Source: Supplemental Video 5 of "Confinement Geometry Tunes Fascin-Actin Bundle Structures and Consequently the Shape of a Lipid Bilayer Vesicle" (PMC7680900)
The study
A cell-free reconstitution. The authors enclose purified actin and the crosslinkers fascin (short) and/or α-actinin (long) in giant unilamellar vesicles (GUVs) of DOPC and cholesterol, and examine the actin structures and the vesicle shapes.

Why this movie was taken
It is one of a series exposing vesicles with different crosslinker mixtures to 488 nm light. Here both crosslinkers are present: fascin/actin 0.1 and α-actinin/actin 0.2 (molar ratios), with 5 µM actin in the standard mix. Grey level shows actin only (10% ATTO 488-labelled); the lipid channel is not shown. Actin may be bundled or unbundled in a given vesicle. The 488 nm light is both the imaging light and the treatment, with 2 s exposure per frame. Spinning disk confocal, single panel, one frame every 2 s, printed clock 0 to 240 s. Scale bar 10 µm.

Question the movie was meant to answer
What, if anything, happens to the actin and to vesicle shape during prolonged 488 nm exposure when both crosslinkers are present?

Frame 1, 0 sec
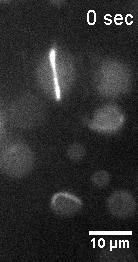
Each vesicle is a closed membrane bag in which purified actin polymerizes and fascin and α-actinin tie the filaments together. In other work, fascin holds parallel filaments tightly, with about 6 nm between them, in stiff bundles, while α-actinin dimers are about 35 nm long; the two can compete or sort into separate domains, although in vesicle rings they were found together (PMC8478941). With no myosin listed, shape should depend on a balance: a bundle resists bending and pushes outward, while membrane tension and bending stiffness press back on it. The 488 nm light could upset either side, by photodamaging filaments or crosslinkers or by oxidizing lipid, and it will also bleach the dye.

At the start, the vesicles hold actin in different states. In one, a straight bundle about 12 µm long spans a lumen roughly 9 µm wide, and its ends reach to or past the faint lumenal actin, so the bundle is probably stretching the membrane into a lemon-like shape; the unlabelled membrane leaves this an inference. Its straightness means that it currently bears any compression without buckling. A smaller vesicle lower down carries a bundle curved along its periphery, probably bent by confinement. A third is drawn to a blunt point with brighter edge actin, while several round neighbours show only diffuse actin, without resolvable bundles.

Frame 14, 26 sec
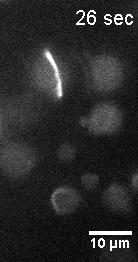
The long bundle is losing its straight, spanning shape. It pivots while nearly straight for about 14 s, then bows from about 16 s until its middle lies roughly 0.9 µm off the end-to-end line, while its span falls from roughly 12 to 11 µm. It stays continuous, and most lumenal actin now lies on its concave side, so it is probably being bent along the vesicle wall. That bow accounts for only about 0.2 of the 0.8 µm of shortening, so most of it must come from tilt out of the optical section or change at the ends. Rising membrane tension or a photodamaged, softer bundle would fit, and so would an already curved bundle turning into view.

Other vesicles do not all change the same way. The pointed one loses its bright edge actin within about 10 s and becomes somewhat rounder, with a faint small body beside it, perhaps a bud or a separate vesicle. In the smaller one, the cornered bundle becomes a smooth arc along one side, with some rotation likely. The lower neighbour, round at the start, is clearly less round by 24 s. A general rise in tension should round them all, so actin loosening or turning in individual vesicles is at least as likely.

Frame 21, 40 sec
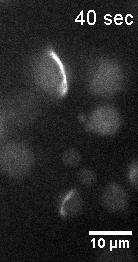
The long bundle keeps yielding gradually: its bow deepens from roughly 0.9 to 1.3 µm off the end-to-end line, while its span falls to about 10 µm. It remains continuous, with the lumenal actin on its concave side, so the vesicle wall is probably still bending it into a peripheral arc. The bow still explains only about a quarter of the lost span, so the bundle is probably also tilting. From about 36 s its lower end broadens, blurs and begins to curl inward. Filaments there may be splaying as crosslinks fail, or the end may be folding or tilting out of the optical section; a single plane cannot separate these.

The smaller vesicle's ring-like arc becomes a shorter, sharper and brighter curved bundle, mostly from 36 s. Rotation bringing the ring closer to edge-on explains this better than new assembly, though some of the ring may have opened. The small, angular neighbour just above it changes outline every few seconds, from triangular to round, elongated and flattened and then round again at 40 s, so it probably holds a short stiff bundle or network and is tumbling, not relaxing. A vesicle drifting in at the field's edge also carries bright actin along its wall. The dimmer diffuse actin in some vesicles may reflect bleaching or focus drift rather than lost protein.

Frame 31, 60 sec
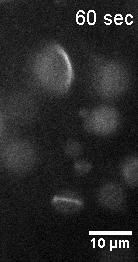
The long bundle is now probably being held against the wall of a rounder vesicle: its bow stays near 1.1-1.4 µm, and it follows the edge of the lumenal actin as a continuous arc whose dim ends still reach about 10 µm apart. The broadened lower end narrows again by 50 s, so folding or tilt explains it better than lasting crosslink failure. The main change is in the bundle's brightness. Its signal above the lumen drops abruptly at 54 s, recovers slightly at 56 s and is less than half its 52 s value by 60 s, while its vesicle's lumenal actin hardly changes. Tilt or defocus must contribute, but filaments may also be leaving or spreading.

The smaller vesicle's bundle turns quickly between 50 and 54 s and ends as a nearly straight, roughly 7 µm bar reaching the lumen's margins. A curved bundle seen edge-on would look straight, so tumbling is likelier than re-stiffening. The angular neighbour above it keeps alternating between round and elongated, now with a short bright streak. Lumenal actin remains enclosed, arguing against gross membrane rupture.

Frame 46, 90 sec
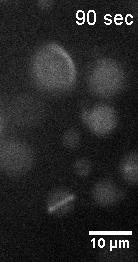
The long bundle's arc is fading in flickers, while its vesicle keeps its actin. After brightening at about 72 s the arc weakens until it barely stands above the lumen at 84 s, partly returns at 86-88 s and dims again at 90 s. Such quick returns mean that the arc is at times turning or drifting out of the optical section, so its faint moments do not by themselves show disassembly. Each recovery is weaker than the one before, however, so filaments may also be spreading or leaving. The lumenal actin now fills a broader, sharper-edged profile about 10.5-11 µm across, still slightly egg-shaped, and does not dim in parallel. The smaller vesicle's bundle also stays distinct, so uniform bleaching cannot explain the loss.

The smaller vesicle's bundle rotates back and forth yet remains a nearly straight bar of about 6.5-7 µm, now crossing mid-lumen. It may be truly straight or an arc seen edge-on, so tumbling is less secure than I suggested. A vesicle at the field's edge shows actin streaks that come and go, probably a moving bundle, and the lower neighbour begins to show a tapered protrusion on one side from about 64 s. Neither bundle loss nor rounding is uniform.

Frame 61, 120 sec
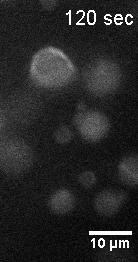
The large vesicle still has its bundle at first: wall actin brightens again at 92-100 s, and at 96-98 s it forms an arc about 12 µm long, matching the original bundle. Bleaching or disassembly would not readily reverse, so the arc had probably rotated or drifted out of the optical section. It then weakens, almost vanishes at 106 s, and from 108 s the brighter wall actin lies on the opposite side. The rim now runs over the top and in some frames covers about 15-16 µm of wall, longer than the original bundle, so turning alone does not explain it; filaments have probably loosened and spread along the membrane, unless a second bundle has come into view. The vesicle looks nearly round at 104-116 s but has a blunt corner where the rim ends at 120 s, so some wall actin may still resist rounding.

The smaller vesicle's bar breaks up gradually: it bends at 96-98 s, becomes clumps at 100-106 s, shows as a short thick band at 108-116 s, and leaves mostly diffuse actin in a rounder, roughly 6 µm profile at 120 s. Unbundling would explain this sequence better than a single end-on tumble, though being out of focus could contribute. The edge vesicle's streaks have become faint, and the lower neighbour's side protrusion is now plain, so neither unbundling nor rounding is complete.

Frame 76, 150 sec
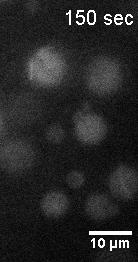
The large vesicle's wall actin is still turning or drifting through the optical section, and it is getting weaker and distorting the vesicle less. At 124 s actin forms a long crescent along one side and the top; at 126-128 s it lies over the top and opposite shoulder, where the vesicle still has a blunt corner. By 134-136 s the rim is gone, leaving diffuse actin in a nearly round profile. A short bright edge returns at 150 s along a flattened side, so some bundled or membrane-adjacent actin probably survives and still shapes the wall locally. The softened, smaller outline at 140-144 s points to defocus, so the intervening rim loss is not proof of disassembly. The lumenal actin brightens by about a quarter during this interval while neighbours without bundles do not, as expected if filaments are returning to the lumen.

The smaller vesicle's bar, which earlier tumbled in and out of shape within seconds, leaves only faint patches at 126-134 s; from 136 s its actin is as even as in a bundle-free neighbour, and its profile is round. That makes lasting unbundling likelier there, though a bundle parked out of plane remains possible. The edge vesicle still shows faint streaks, and the lower neighbour keeps its side protrusion, so neither unbundling nor rounding is complete everywhere.

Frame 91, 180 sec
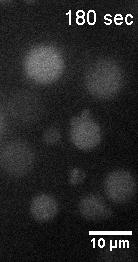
The large vesicle has settled into a nearly round, roughly 8.5-9 µm body with diffuse actin. Its short bright edge fades by about 160 s and no clear rim returns through 180 s, a longer absence than its earlier disappearances. The former bar-bearing vesicle stays round and diffuse. The edge vesicle, now wholly in view, shows a last faint spot at 156 s and slight unevenness to about 168 s, and by 174 s it too is round and evenly filled. Three vesicles that held bundles have therefore lost them in this plane, which strengthens the case that the bundles have loosened enough for membrane tension to dominate, although bundles lying out of plane remain possible.

The small angular vesicle behaves differently: its roughly 4 µm profile looks round with a faint streak at 156 s, triangular with actin along one side at 164 s, round again at 176 s and narrow with a bright streak at 180 s. It probably still holds a stiff bundle or network that deforms the membrane and shows as it tumbles.

The formerly pointed vesicle keeps its small body in contact as both move, favouring a bud or adhering vesicle over chance overlap. The lower neighbour's protrusion also persists, so rounding remains incomplete.

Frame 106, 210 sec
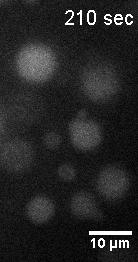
The vesicles that lost their bundles now hold dispersed actin and stay round. The large vesicle drifts but remains about 8.5-9 µm across, and no rim or bar returns in it. The former bar-bearing vesicle, about 6 µm across, and the former streak-bearing edge vesicle also stay round and diffuse. Tumbling earlier brought bundles back within seconds, so this long absence makes lasting unbundling the likelier reading, although this plane cannot show whether single filaments or small bundles remain. The large and bar-bearing vesicles keep their size and lumenal actin, which argues against gross membrane rupture.

The small angular vesicle is not following them. It stays narrow until about 186 s, is angular again at 192-196 s, looks round at 198-204 s and then flattens into an oval at 208 s before rounding once more at 210 s. It still alternates as it tumbles, so a stiff bundle or network probably survives inside it, although no strong streak is seen after about 186 s.

Shape has not relaxed everywhere else either: the lower neighbour keeps its tapered protrusion, and the formerly pointed vesicle keeps its attached small body. Surviving actin could support the taper, but a bud or adhering vesicle could persist without it.

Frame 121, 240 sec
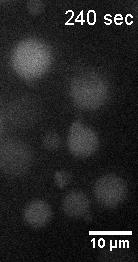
The system ends with most bundles no longer resolved, but its loss of actin order is incomplete. The small angular vesicle still deforms: it elongates at 216-220 s, becomes triangular at 224 s, looks round at 230-234 s, then shows a faint streak along one side of a narrower profile at 240 s. A stiff bundle or network probably survives and tumbles inside it.

The large vesicle stays about 8.5-9 µm across and nearly round, yet a small bright patch builds mid-lumen from about 216 s, is strongest at 220-224 s and fades by 230 s, with a weaker trace near 236 s. This could be a bundle remnant crossing the optical section, so unbundling there may be only partial. The former bar-bearing vesicle remains round and evenly filled, the strongest case for lasting unbundling.

The formerly pointed vesicle and its small body now form one teardrop profile, favouring a connected bud, though rotation could superimpose two vesicles. The lower neighbour's taper has mostly faded, showing only weakly at times up to about 232 s, by relaxation or by leaving the plane. Lumenal actin remains enclosed throughout, so gross membrane rupture is unlikely. Without a membrane channel or unexposed control, the cause stays open.

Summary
In these vesicles, fascin and α-actinin tie actin filaments into stiff bundles that push outward on the membrane, while membrane tension and bending resistance push back. At 0 s, one bundle about 12 µm long stood straight across a vesicle roughly 9 µm wide, probably stretching it, and a smaller vesicle held a curved peripheral bundle. Under 488 nm light the long bundle bowed from about 16 s and became a wall-following arc by 40-60 s, dimming sharply after 52 s. Its wall actin then came and went as the vesicle turned or drifted through the optical section. It still matched the original length at 96-98 s, spread over 15-16 µm in some frames at 108-124 s, and was gone by 136 s apart from a short edge at about 150 s. From about 160 s the vesicle stayed nearly round with mostly diffuse actin, apart from a transient patch at about 216-226 s. The smaller vesicle's bundle tumbled, bent at 96-98 s, broke into clumps and a short band until about 118 s, and left an evenly filled, round lumen from 136 s. A vesicle at the field's edge lost its streaks by about 174 s. A small angular vesicle kept deforming until 240 s. Lumenal actin stayed enclosed, so gross rupture is unlikely.

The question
The movie answers this largely. During prolonged exposure, resolved bundles bend and give way to diffuse actin, and the vesicles that held them become rounder: compare 0, 40, 120 and 180 s. The likeliest reading is that bundles lose their integrity and membrane tension then dominates shape. The response is incomplete, since the small angular vesicle still shows a streak at 180 and 240 s. Several vesicles were round and diffuse from the start and changed little. Rotation and focus changes confuse individual disappearances. The companion movies help with the cause: bundles also give way with fascin alone or with less α-actinin, whereas α-actinin bundles without fascin persist for 240 s of longer exposures even as their signal falls to about a third. Light alone therefore does not dissolve every bundle, and bleaching does not by itself erase one. This points to fascin-bundled actin as the sensitive part, and the membrane stays continuous in the companion movie that shows lipid. There is still no unexposed control, so the molecular target remains open.

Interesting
First, the large vesicle's lumenal actin is about 40-50% brighter at 180-240 s than over the first 100 s, rising mostly after 120 s, while two bundle-free neighbours dim slightly and the pointed one dims too. Bundle actin has probably returned to the lumen. Confidence is moderate, because focus also changed; z-stacks summing actin per vesicle would test this.

Second, the long bundle bows over about 16-40 s, before its signal falls at 52-60 s and well before its actin looks dispersed. Crosslinks may loosen and soften it before filaments separate, tension may rise first, or a curved bundle may turn into view. Confidence is moderate for the order and low for the cause. Tracking a far-red label with and without 488 nm light, alongside membrane fluctuation analysis and oxygen scavengers, could separate these.

Third, the small angular vesicle, about 4 µm across, still deforms at 240 s. Its bundle may contain a more resistant crosslinker mix, perhaps richer in α-actinin, or its short bundle may resist buckling better. Confidence is low, with one example. Labelling each crosslinker and relating bundle survival to composition and vesicle size would test both.

